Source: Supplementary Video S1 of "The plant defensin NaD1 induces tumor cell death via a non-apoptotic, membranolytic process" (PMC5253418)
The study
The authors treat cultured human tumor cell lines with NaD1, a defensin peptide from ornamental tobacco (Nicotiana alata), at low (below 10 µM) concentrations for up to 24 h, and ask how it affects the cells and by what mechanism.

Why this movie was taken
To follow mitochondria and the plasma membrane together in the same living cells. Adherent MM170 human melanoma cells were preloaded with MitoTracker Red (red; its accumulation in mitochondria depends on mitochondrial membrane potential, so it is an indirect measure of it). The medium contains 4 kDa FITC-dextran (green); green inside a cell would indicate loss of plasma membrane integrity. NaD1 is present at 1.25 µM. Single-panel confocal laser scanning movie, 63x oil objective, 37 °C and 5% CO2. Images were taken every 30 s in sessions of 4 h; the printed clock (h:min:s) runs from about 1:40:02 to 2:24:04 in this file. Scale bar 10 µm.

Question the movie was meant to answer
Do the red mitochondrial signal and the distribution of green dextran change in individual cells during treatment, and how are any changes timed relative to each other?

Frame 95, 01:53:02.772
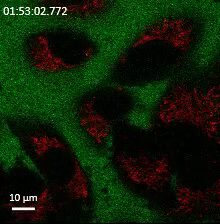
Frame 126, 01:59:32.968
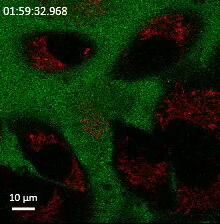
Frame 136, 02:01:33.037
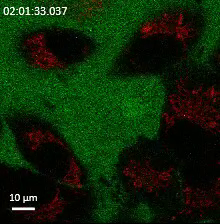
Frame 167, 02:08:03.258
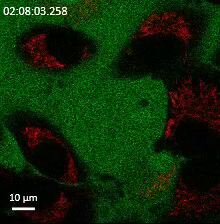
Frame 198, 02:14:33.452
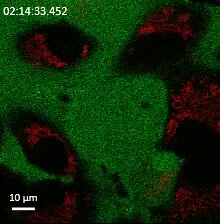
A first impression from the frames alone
Nuclear dextran signal transiently exceeds the medium. Seen: after flooding, one compact patch becomes brighter than the bath, peaks near 02:03:30 at 40-50% above it by the earlier notes, and fades by about 02:07. Established: simple diffusion of an inert tracer cannot exceed bath concentration, and fluorescein brightness depends on pH. Inference: dextran may bind chromatin or NaD1-coated nuclear material, or local pH or quenching may change. The fading would then mark dispersal of nuclear contents. The patch looks more compact than the earlier dextran-free nuclear area, which could suggest condensation.

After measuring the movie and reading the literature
Dead-cell nucleus outshines the green medium
After two melanoma cells in this movie were breached, green dextran became brighter than the medium at the site of each nucleus, strongly but briefly in one cell (about 1.5 times, settling near 1.1) and weakly but lastingly in the other (about 1.15 times); why is untested.

First, what is missing. Nothing in the file can test why the patch is bright: there is no DNA stain, z-stack, second dye, labelled NaD1 or cell killed without NaD1. Cause and mechanism below are inference, from two cells in one movie.

The observation holds. When the central melanoma cell is breached, dextran fills it within about a minute. At 2:00:33 a patch brighter than the medium appears, reaches 1.5 times local bath by 2:03:03-2:03:33, and falls to 1.05-1.08 by 2:07. No single-image bath box exceeds 1.11. The fade is incomplete: averaged over later images, the patch's last position stays 1.08-1.11 (null maximum 1.05), although that position was chosen after the fact and the older centre drops below bath beside a dark bleb.

For this cell, nuclear identity is well supported. The paper's DIC panel at the patch's first frame shows a rounded corpse with a large nucleus, and hand registration puts its centre 2-3 pixels from the patch. A large nucleus argues against condensation; a small patch could be a slice through it.

The cell below, breached about two minutes later, also passes bath level at its nuclear site, averaging 1.13-1.16 to the end when followed as it moves, while its cytoplasm stays near 0.65. Three of its 16 late images, taken singly, are within noise. Thus 2 of 2 fully visible breached cells show an excess, but only 1 of 2 the strong transient. A third cell, cut by the frame, is not counted.

What does the fade mean? The patch moves 6-7 um and narrows rather than spreading, and the corpse's red signal has gone from the section while DIC still shows the corpse. That suits a corpse shifting through the slice. Against this, DIC shows the nucleus crisply at onset, the neighbours show no clear focus change, and a residue remains. Loss of nuclear contents remains a live rival; I put movement at about even odds.

Retention by nuclear material is the likeliest cause of the excess. pH alone poorly explains 50% but could give cell 2's 15%, and lensing is not excluded. Labelled NaD1 gathers in nucleoli of permeabilized cells, which makes NaD1 a candidate and no more. Dyes concentrating in dead cells are familiar from trypan blue.

The paper stops its figure at onset and plots whole-cell averages, so it does not report this. What is left as new is small: dextran above bath at two dead nuclei, a caution against reading its brightness purely as permeability.

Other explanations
(1) Fade is release of nuclear contents or bound dextran (first reader). For: amplitude falls 0.75 to about 0.25 as well as size; a residue near cell 2's level could be what remains. Against: patch shrinks rather than spreads; cell 2's excess lasts to the end. About 0.35; may coexist with movement. 
(2) pH or dequenching. A 50% rise is hard to get near medium pH and at 10 ug/ml (established), but a lasting 10-15% rise as in cell 2 could be, so this rival is weak for cell 1 only. About 0.15. 
(3) Optics: lensing, scattered or out-of-focus light from the rounded corpse. Out-of-focus light still needs a source above bath; lensing is not excludable without z-stacks. About 0.18. 
(4) Display scaling: cannot create a local patch but may alter the ratio 1.5. 
(5) Noise or saturation: excluded for time-averaged signals and for the peak; not for individual late images of cell 2. 
(6) Condensation: patch smaller than the nucleus, but DIC shows a large round nucleus and the paper reports nuclear swelling. About 0.15. 
(7) Corpse autofluorescence: not separable by colour. About 0.05.

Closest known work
Nearest opened: PMC3968744 (passages): NaD1 lysing U937/PC3 cells with 4 kDa FITC-dextran and PI; BODIPY-NaD1 gathers at blebs, cytoplasm and nucleolus. Same peptide and tracer; the passages do not report dextran above bath in nuclei, and I could not view its videos. What is left: dextran itself exceeding bath at two nuclear sites in MM170. 
PMC6980413 (passages): trypan blue, an azo dye, enters and concentrates in membrane-compromised dead cells, with protein binding discussed. This is the known kind (a non-permeant dye held by dead-cell material); it is another dye, whole-cell, in Jurkat cells. 
PMC8720079 (passages): dextran influx in secondary necrosis by flow cytometry; no spatial nuclear excess in the passages. PMC10488113 (passages): fixable dextran treated as a volume marker of dead cardiomyocytes. PMC8399729 (passages): nothing on nuclear dextran in the one passage returned. PMC11858626, PMC5552233, PMC7732746: abstract openings only; respectively dextran uptake in live versus dead cells, a cationic peptide entering nuclei, and nucleoplasm being less dense than cytoplasm (could explain nucleus above cytoplasm, not above bath).

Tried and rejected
Noise and saturation: rejected for the peak and the averages. Bath change or bleaching: bath flat. Red bleed-through: no matching red patch. Upper-left bath reference: dropped, a neighbour later enters it. Fixed-disc drop of cell 2 after frame 216: explained by movement once tracked. My own earlier reading that cell 1's patch vanished: withdrawn, a residue of 1.08-1.11 remains at its last position. Integrated excess goes negative as the bleb and neighbour enter the box, so it cannot settle dispersal. Field-wide focus shift as the cause: no clear support. Top-edge cell: not counted.

